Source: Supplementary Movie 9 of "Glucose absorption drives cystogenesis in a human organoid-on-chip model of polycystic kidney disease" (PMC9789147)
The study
The authors grow kidney organoids from human pluripotent stem cells, gene-edited to lack PKD1 or PKD2, the genes mutated in PKD, in which fluid-filled cysts grow from kidney tubules. They study how the organoids' surroundings, transport and cell polarity relate to cysts.

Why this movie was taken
To watch young mutant organoids in real time during the period of cyst formation, in adherent culture. Phase contrast, no fluorescent markers. Eight panels: the four on the left are PKD1-/- and the four on the right PKD2-/-, each a separate region of interest. No non-mutant control is shown. A label gives the day, from Day 1 in the first frame to Day 6 in the last usable frame; the text says filming covered eight days. The frame interval is not stated. The scale is that of Figure 5g, value not given here. The file is said to play forward and then in reverse, so a backward run is not a biological reversal.

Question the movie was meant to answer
Where in the organoids do cysts form, and from which structures?

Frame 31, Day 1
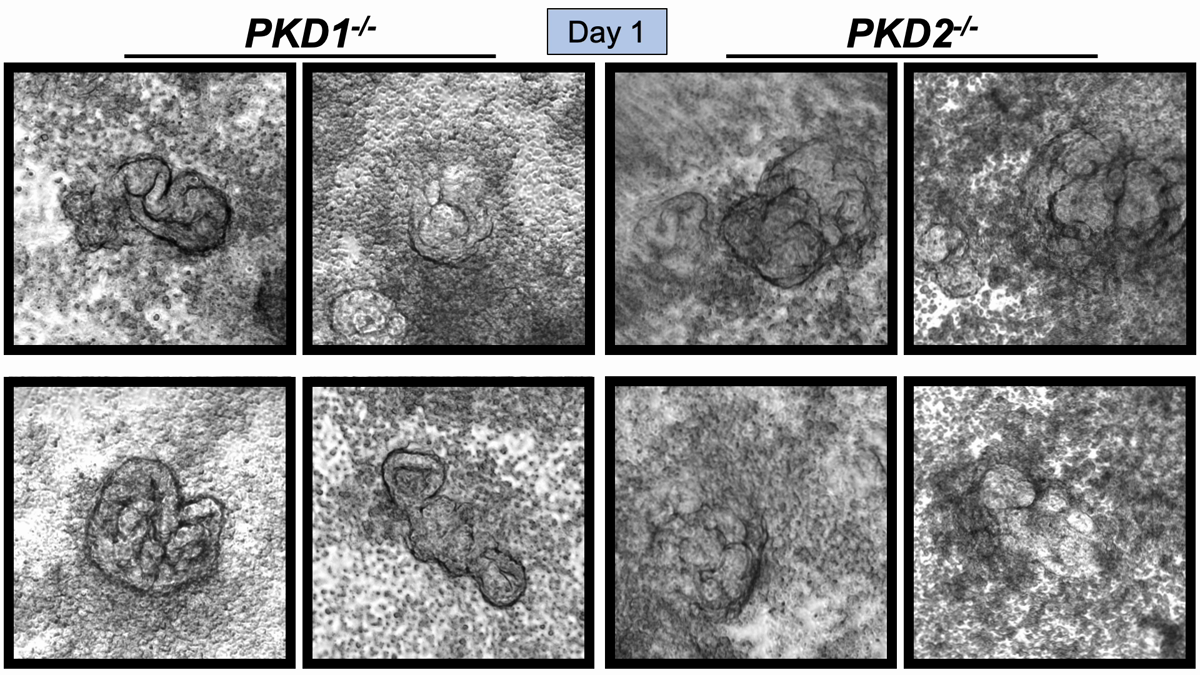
Each region holds a young kidney organoid: folded epithelium that human stem cells have built on a bed of surrounding, probably stromal, cells. In organoids of this kind, podocyte clusters connect to proximal and then distal tubule segments. Tubule cells normally face an enclosed lumen with their apical side, seal it with tight junctions, and move solute and water across the wall while holding its diameter steady. Polycystin-1 and polycystin-2, encoded by PKD1 and PKD2, act together, partly at the primary cilium, to restrain tubule expansion; how they do so is still debated. With either protein missing, the movie asks which part of the organoid balloons first.

At Day 1 most of the organoids are still compact and tubular. In the PKD1-/- regions, sharply outlined epithelium bends into loops and lobes, one a chain with rounded ends, and the PKD2-/- organoids are mostly denser, coiled clumps. No large, clear, thin-walled cyst is present. A few small, pale, rounded compartments, in one PKD1-/- region and beside or within two PKD2-/- organoids, could be early dilated lumens, but phase contrast cannot distinguish these from rounded podocyte clusters or tubule bends seen end-on. Segment identity is likewise unmarked, and without a non-mutant control, later swelling cannot by itself be credited to polycystin loss.

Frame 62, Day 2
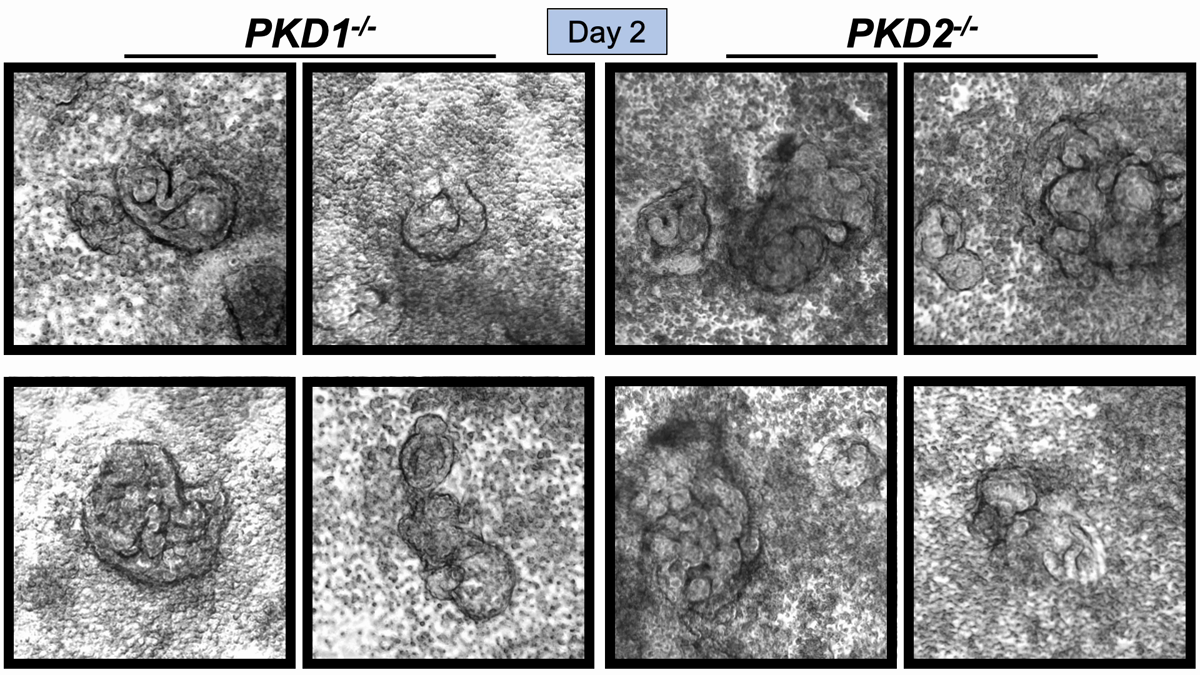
The organoids are still mainly building and folding epithelium, with no unmistakable cyst yet. In a PKD2-/- region, a vague pale patch beside the organoid now resolves into a hairpin-folded, tubule-like structure, while its neighbouring pale compartment has barely enlarged. Other PKD2-/- organoids show more distinct lobes and coils. Probably tubule cells are proliferating and rearranging, so the epithelium lengthens and buckles, though focus differences could exaggerate this sharpening.

The strongest sign of expansion is in the chain-like PKD1-/- organoid: its lower terminal lobe has grown by about three quarters in outline area, while the middle stays narrower and lumpy. Swelling is therefore local, not uniform. The lobe's edge has thinned and its interior is nearly as pale as the culture around it, so fluid accumulating in a sealed lumen is a fair reading. Its speckled texture leaves added cells or a growing podocyte cluster possible, since the specks could lie inside it or belong to stroma seen through it.

The small pale compartments noted on Day 1 have not ballooned, which weakens their reading as rapidly expanding cysts; one in a PKD1-/- region is now too indistinct to follow.

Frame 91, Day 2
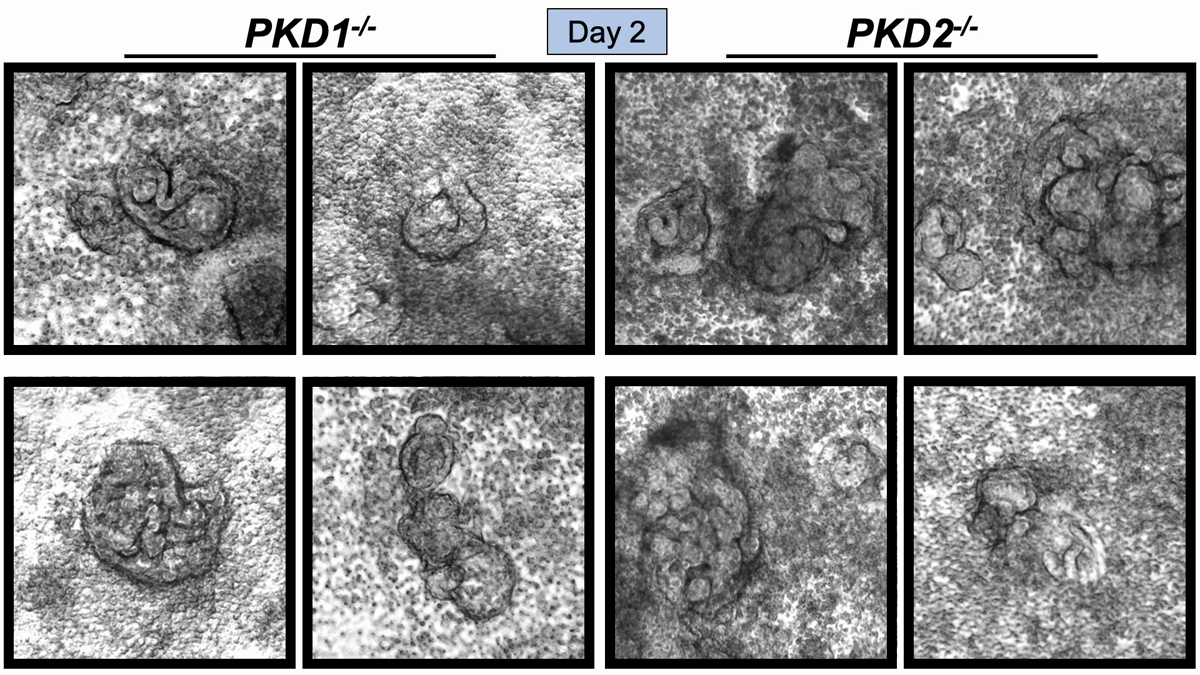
The organoids show no visible change over this interval: every loop and lobe keeps its outline in both genotypes, including the widened terminal lobe of the chain-like PKD1-/- organoid and the pale compartments beside the PKD2-/- organoids.

This probably does not mean that growth or fluid transport has paused. The surrounding cells, which in a live culture would normally shift, divide or round up within hours, also keep the same positions and shapes. The movie is therefore probably holding a single Day 2 time point, with little or no biological time passing. The stillness neither supports nor weakens fluid filling as the cause of the lobe's swelling, and expansion has to be judged between distinct time points.

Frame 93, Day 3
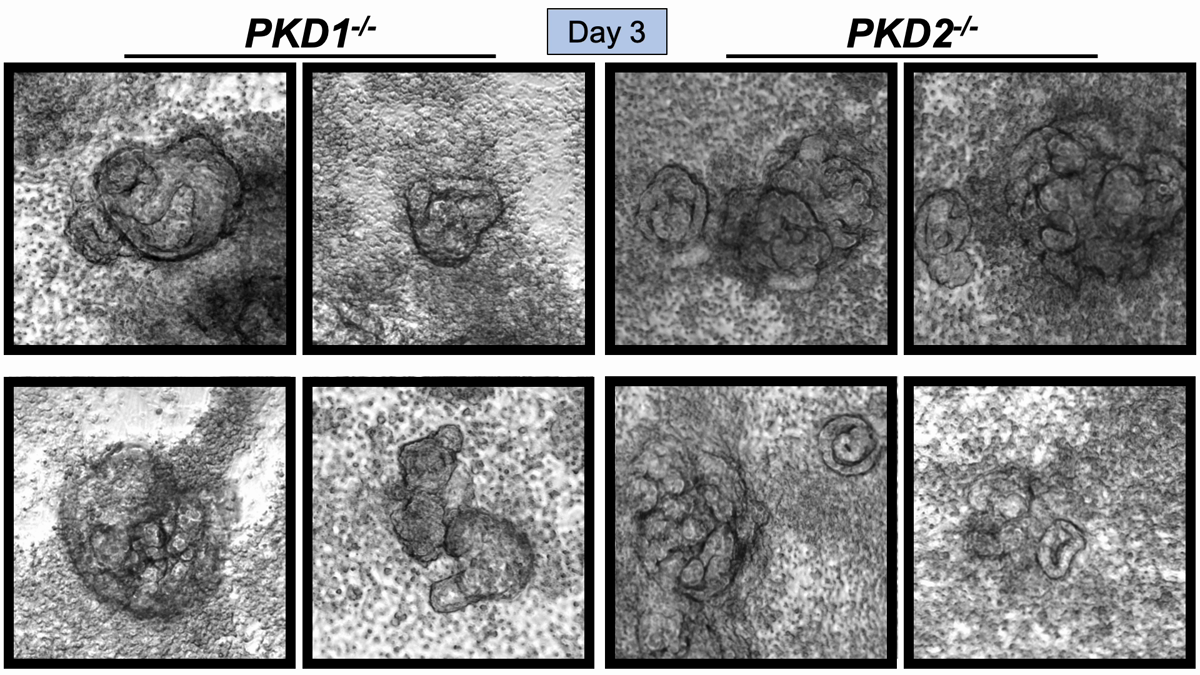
The epithelium is both folding and enlarging, but there is still no large, clear, thin-walled cyst in either genotype. One PKD1-/- organoid has grown rounder, its continuous outer wall enclosing an S-shaped boundary between granular lobes. Probably proliferating cells are folding against one another inside a shared wall; fluid may contribute, but no clear lumen dominates.

The chain-like PKD1-/- organoid's swollen lower end has grown by roughly half in area since Day 2 and become a thick, curved segment with a short blunt end. It is also darker and more granular than before, which favours added tissue and bending, though a lumen bounded by thicker or overlapping walls would look similar.

In PKD2-/-, a faint isolated structure has sharpened into a ring around an inner rounded body, and another small organoid looks similarly nested. Each could be a wall separating from a podocyte-like cluster, or a tubule bend seen end-on; focus could add to the sharpness. Another PKD2-/- structure, the former hairpin, is now a compact oval with a slit-like centre, perhaps a narrow lumen. Near one PKD1-/- organoid the stromal sheet has opened a largely cell-free gap, suggesting retraction or loss.

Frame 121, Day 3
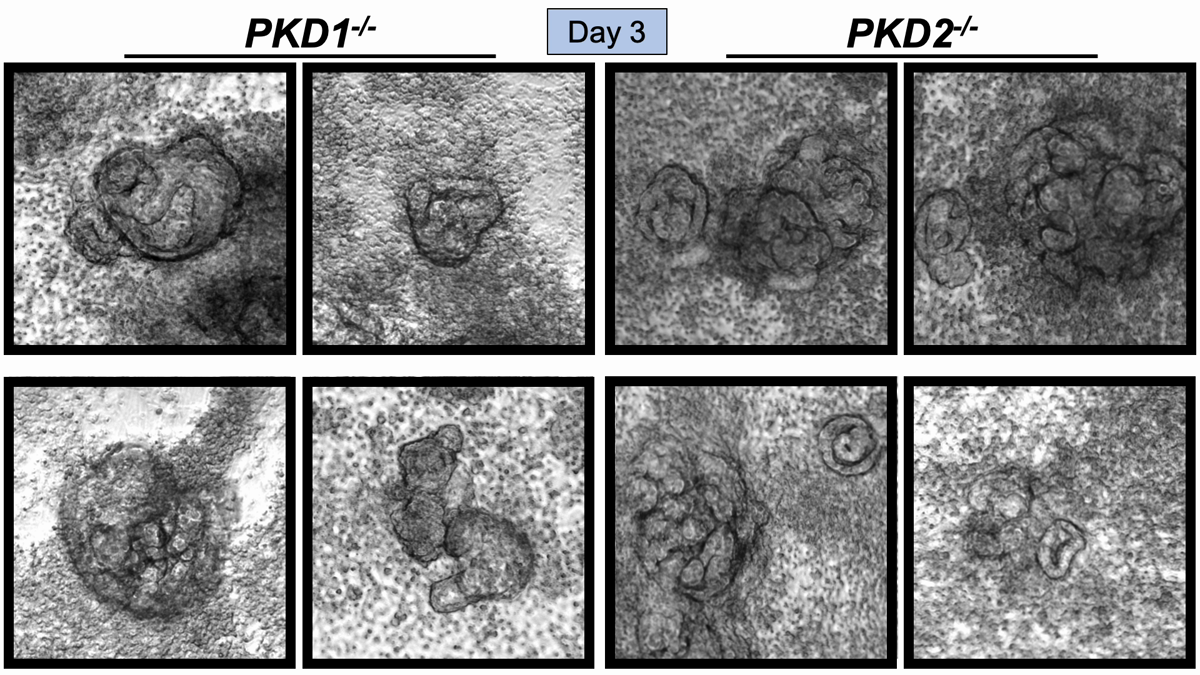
The organoids show no visible change: in both genotypes the epithelium keeps every fold and outline, including the S-shaped boundary inside the rounded PKD1-/- organoid, the ring around its inner body in PKD2-/-, and the slit-like centre of the PKD2-/- oval. The stromal cells also stay in place, and the cell-free gap beside the PKD1-/- organoid neither widens nor closes.

Living stroma would normally shift within hours, so, as on Day 2, the movie is probably holding one Day 3 time point. The stillness therefore says nothing about whether the tubule cells are secreting fluid, and it cannot show whether the space between ring and inner body is a filling lumen. If the record is really about one image per day, the remodelling between Day 2 and Day 3 may have been gradual or abrupt, and its intermediate steps were not seen. The next distinct time point is the real test: a filling lumen should widen and clear, whereas folding tissue should stay granular.

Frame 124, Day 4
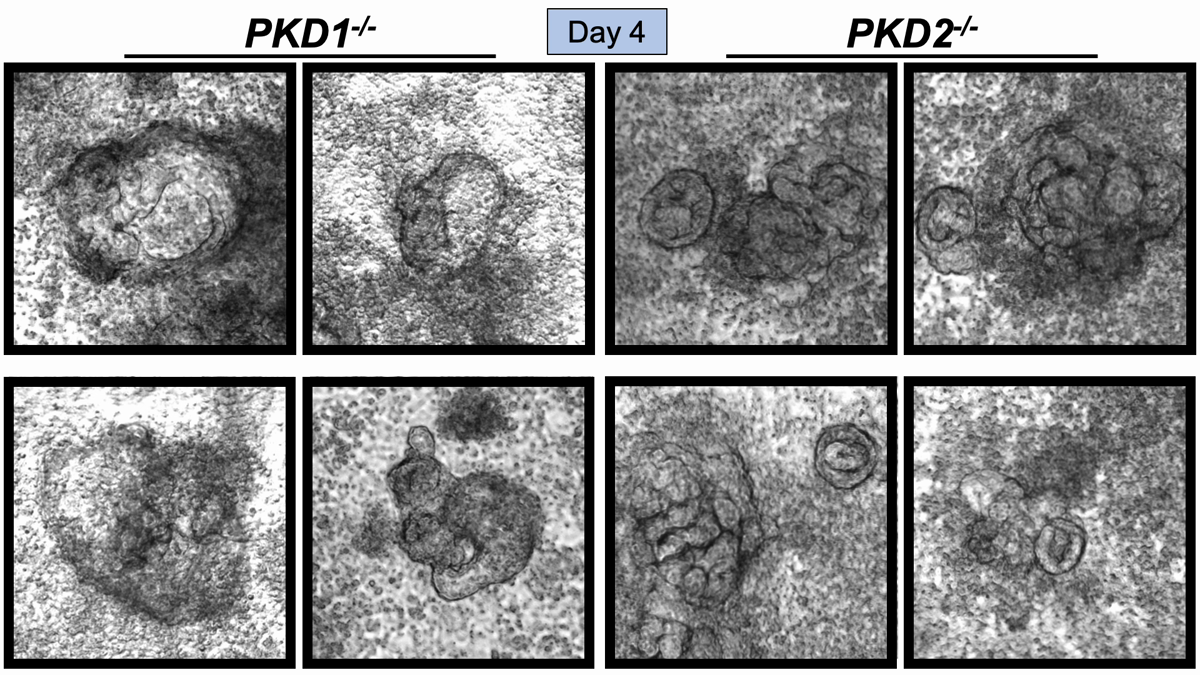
The first convincing candidates for cysts now appear, all in PKD1-/-. The rounded organoid changes most: the granular lobes inside its wall have given way to a broad pale area filling about half of it, crossed by thin sharp lines that could be folds of a stretched wall, and its outline is about half again larger, though its edge is soft. One small organoid has turned from a compact loop into a dense remnant joined to a rounded, pale compartment with a thin edge, so transparent that the cobbled stroma shows through. A larger organoid has a similar pale bulge at its margin while its core stays dense. Widening and clearing together favour fluid entering a sealed lumen, probably with wall cells stretching or dividing to cover it; the segment is unmarked, so tubule origin remains an inference.

The chain-like PKD1-/- organoid's curved segment has enlarged by about a third but stays granular, so added tissue remains possible there. The PKD2-/- rings and oval are rounder and more clearly double-walled, yet hardly larger, so they have not passed the filling test. The stromal gap is now largely covered with cells, which argues against lasting loss and suggests migration or regrowth.

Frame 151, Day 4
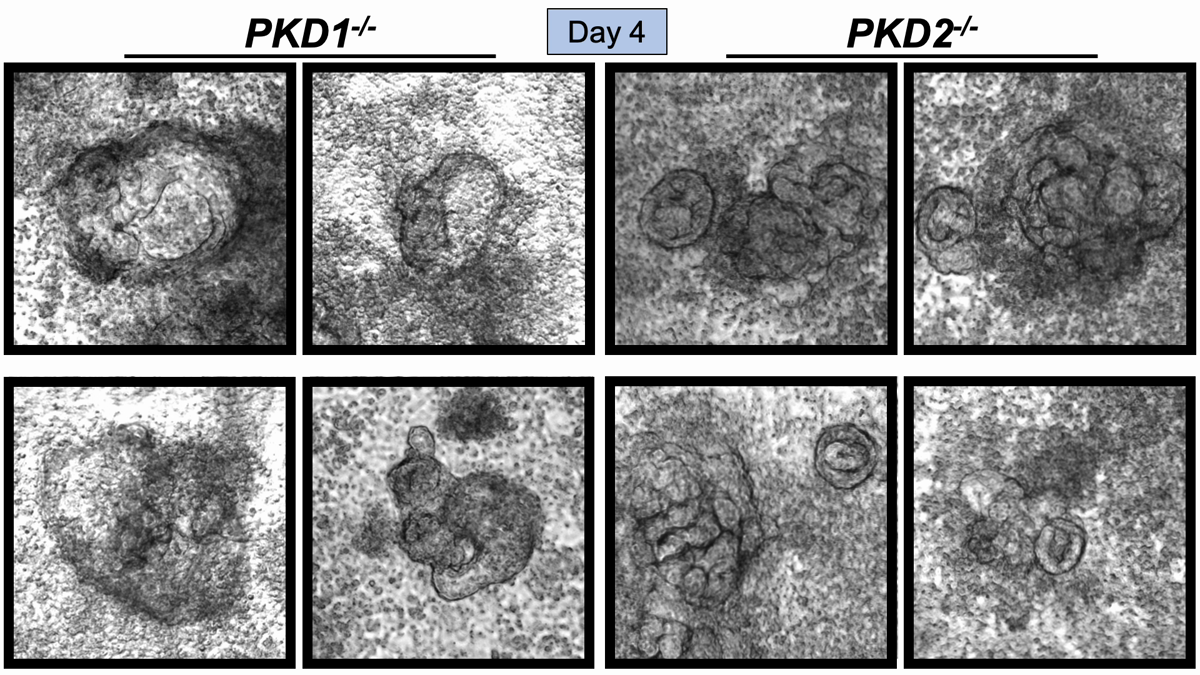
The organoids show no visible change: the pale compartments of three PKD1-/- organoids keep the same extent, the chain-like organoid keeps its broad granular segment, and the PKD2-/- rings and oval keep their double walls. The stromal cells are equally still, so the movie is probably holding its Day 4 time point, as it did on Days 2 and 3.

The compartments therefore cannot yet be called stable or growing. In two organoids the bulge is one-sided, which suggests that a single stretch of epithelium is yielding while the rest holds its shape; in the rounded organoid the clearing fills much of the interior. One time point cannot separate fluid secretion from a thinning, spreading sheet of cells. If these are sealed, fluid-filled lumens, by Day 5 they should probably be larger and rounder, with a taut wall; a spreading sheet should flatten and lose its rounded edge.

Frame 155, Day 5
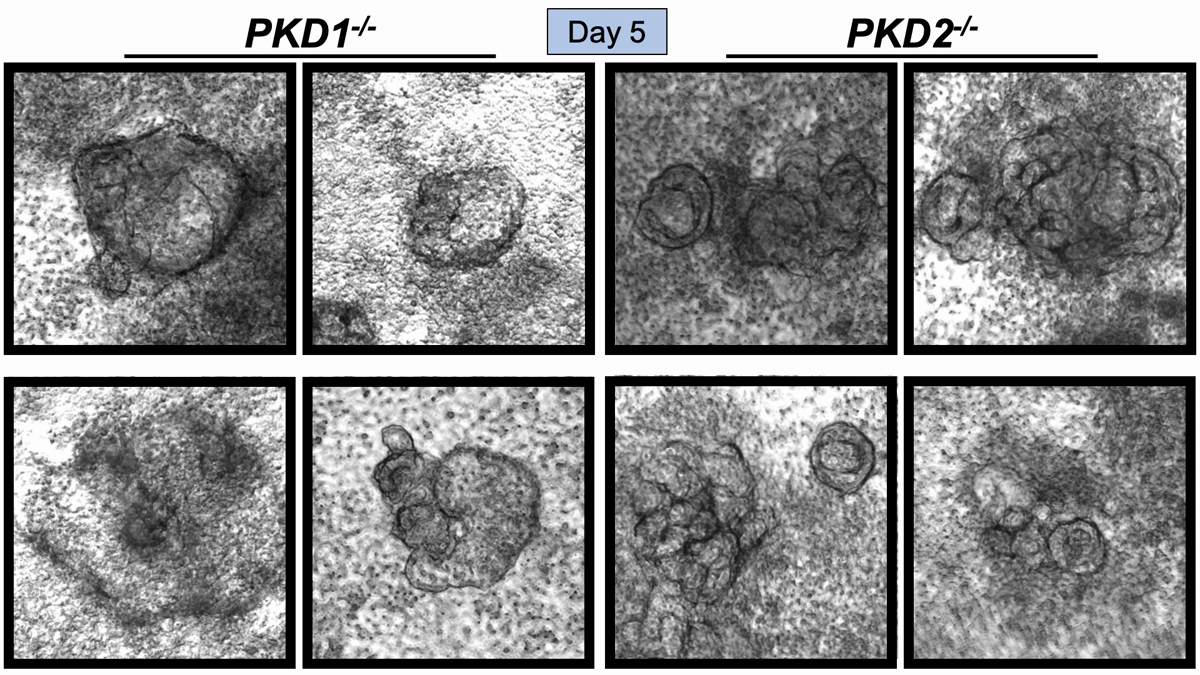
Expansion is now clearest in the chain-like PKD1-/- organoid, while another PKD1-/- organoid has lost ground. The chain's broad segment has grown by about 40% in area into a rounded, thin-edged sac, while the neighbouring lobes stay small and folded. It has enlarged more than cleared, so both fluid filling and added wall cells fit, and its position beside compact lobes suggests that one segment yields, though tubule identity is unmarked.

The rounded PKD1-/- organoid goes the other way: its pale area is about half its Day 4 extent or less, now confined against one side of the outer wall, and the organoid is somewhat smaller. A lumen that leaked or was reabsorbed would do this, but a change of focal depth could contribute.

The small PKD1-/- bulge gives a mixed answer: it is rounder and better bounded but hardly larger, which fits a closed lumen better than a flattening sheet. The larger PKD1-/- organoid now has a faint, broad arc well outside its dense remnants, which could be an expanding cyst wall or spreading tissue, partly out of focus.

In PKD2-/-, the rings remain small and double-walled around their inner bodies, and none has cleared comparably.

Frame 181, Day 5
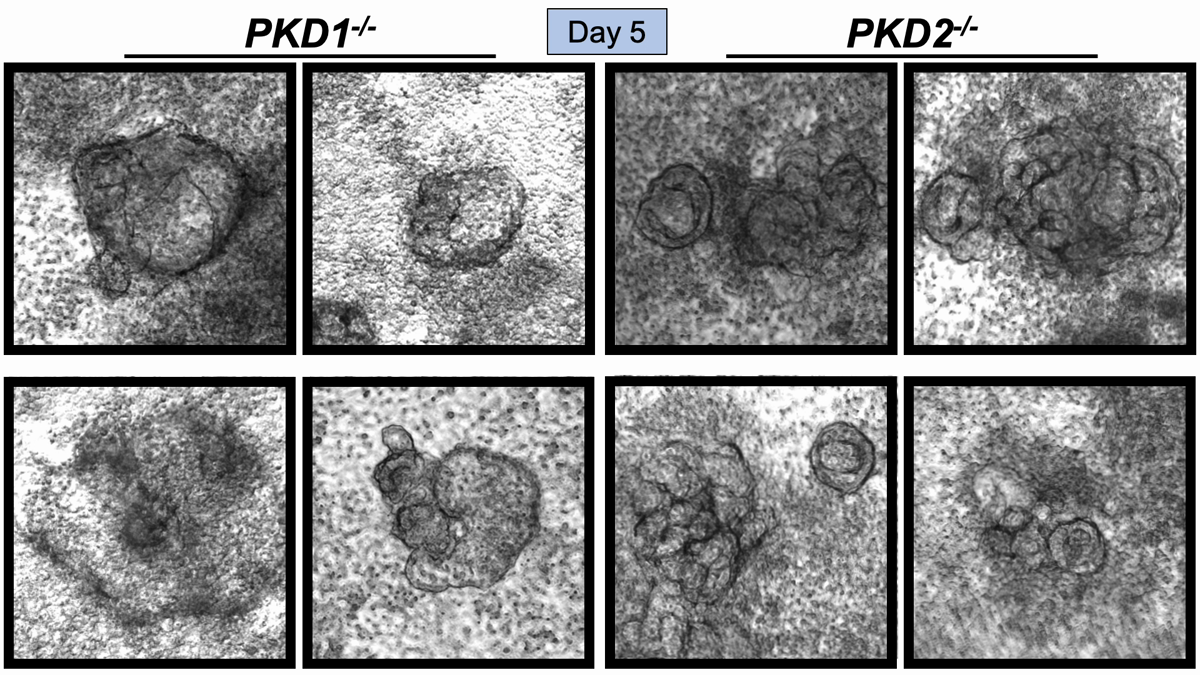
The organoids show no visible change: the chain-like PKD1-/- organoid's sac keeps its thin edge and small folded neighbours, and the PKD2-/- rings keep their inner bodies. The surrounding cells are just as still, so this is probably another held time point, which says nothing about whether the sac is still filling.

The rounded PKD1-/- organoid, the one with the S-shaped boundary on Day 3, keeps a pale, rounded compartment against one side of its outer wall, with denser, folded tissue packed opposite and thin, sharp lines crossing it. This could be what is left of the broader Day 4 clearing, with the lines as wall folds slackened by lost volume or as overlapping epithelial edges; it remains partly granular, so a thick lobe is still possible. If fluid is refilling it, by Day 6 the compartment should widen and press the dense tissue aside.

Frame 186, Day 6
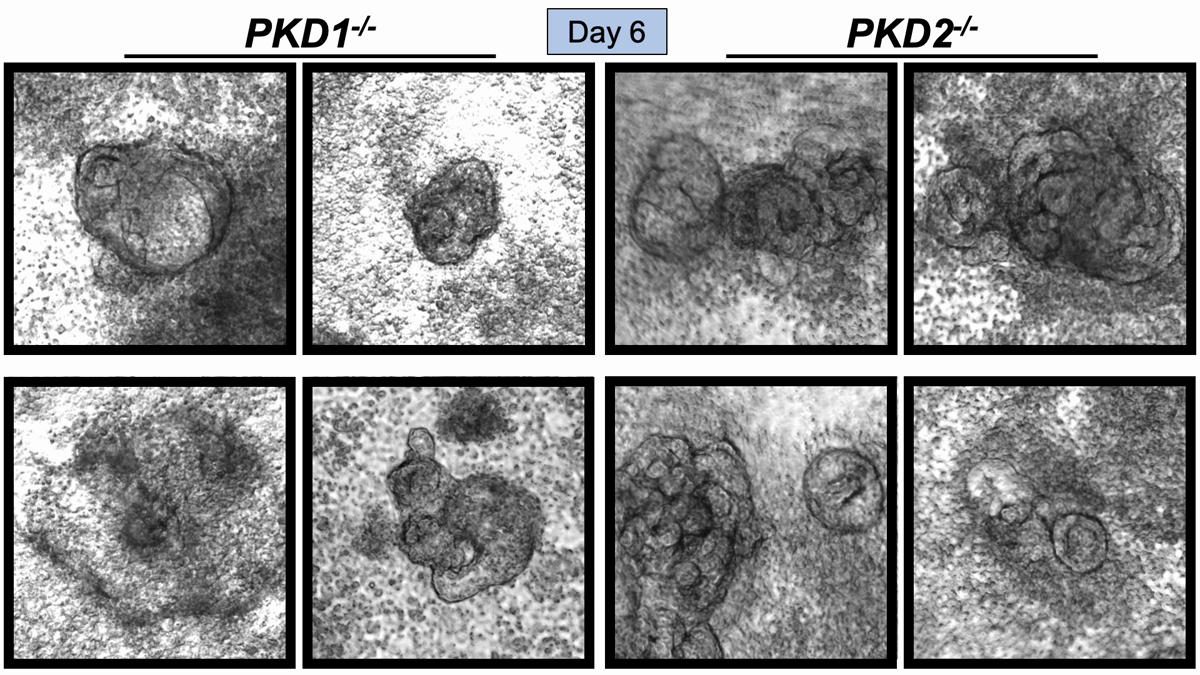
The PKD2-/- organoids now provide the best filling candidates, while PKD1-/- expansion is not one-way. The PKD2-/- ring beside a coil has gone from roughly round to a tall oval about half again as long, with only a few folds inside, and the isolated ring is about a fifth to a quarter wider, with a small folded remnant of its inner body. The ring that was a hairpin on Day 2 keeps its size and a faint inner contour. Net solute and water entry into closed lumens fits, though transport direction is invisible, and softer focus blurs the larger ring.

In PKD1-/-, the small organoid has lost its pale bulge and is compact and dense, with a sharp outer wall around at least one small rounded profile. Leakage could deflate a hollow sac and crumple its wall, but tissue contraction is possible, and the surrounding stroma does not match Day 5 well enough to exclude a shift of field or focus. The rounded PKD1-/- organoid is smaller still, with its pale compartment confined to one side, so it did not refill.

Two regions add no Day 6 evidence: the chain-like organoid's image is the same as on Day 4, stroma included, and the arc-bearing region's is the same as on Day 5. Both are probably repeated images, so the chain's apparent shrinkage is not an event.

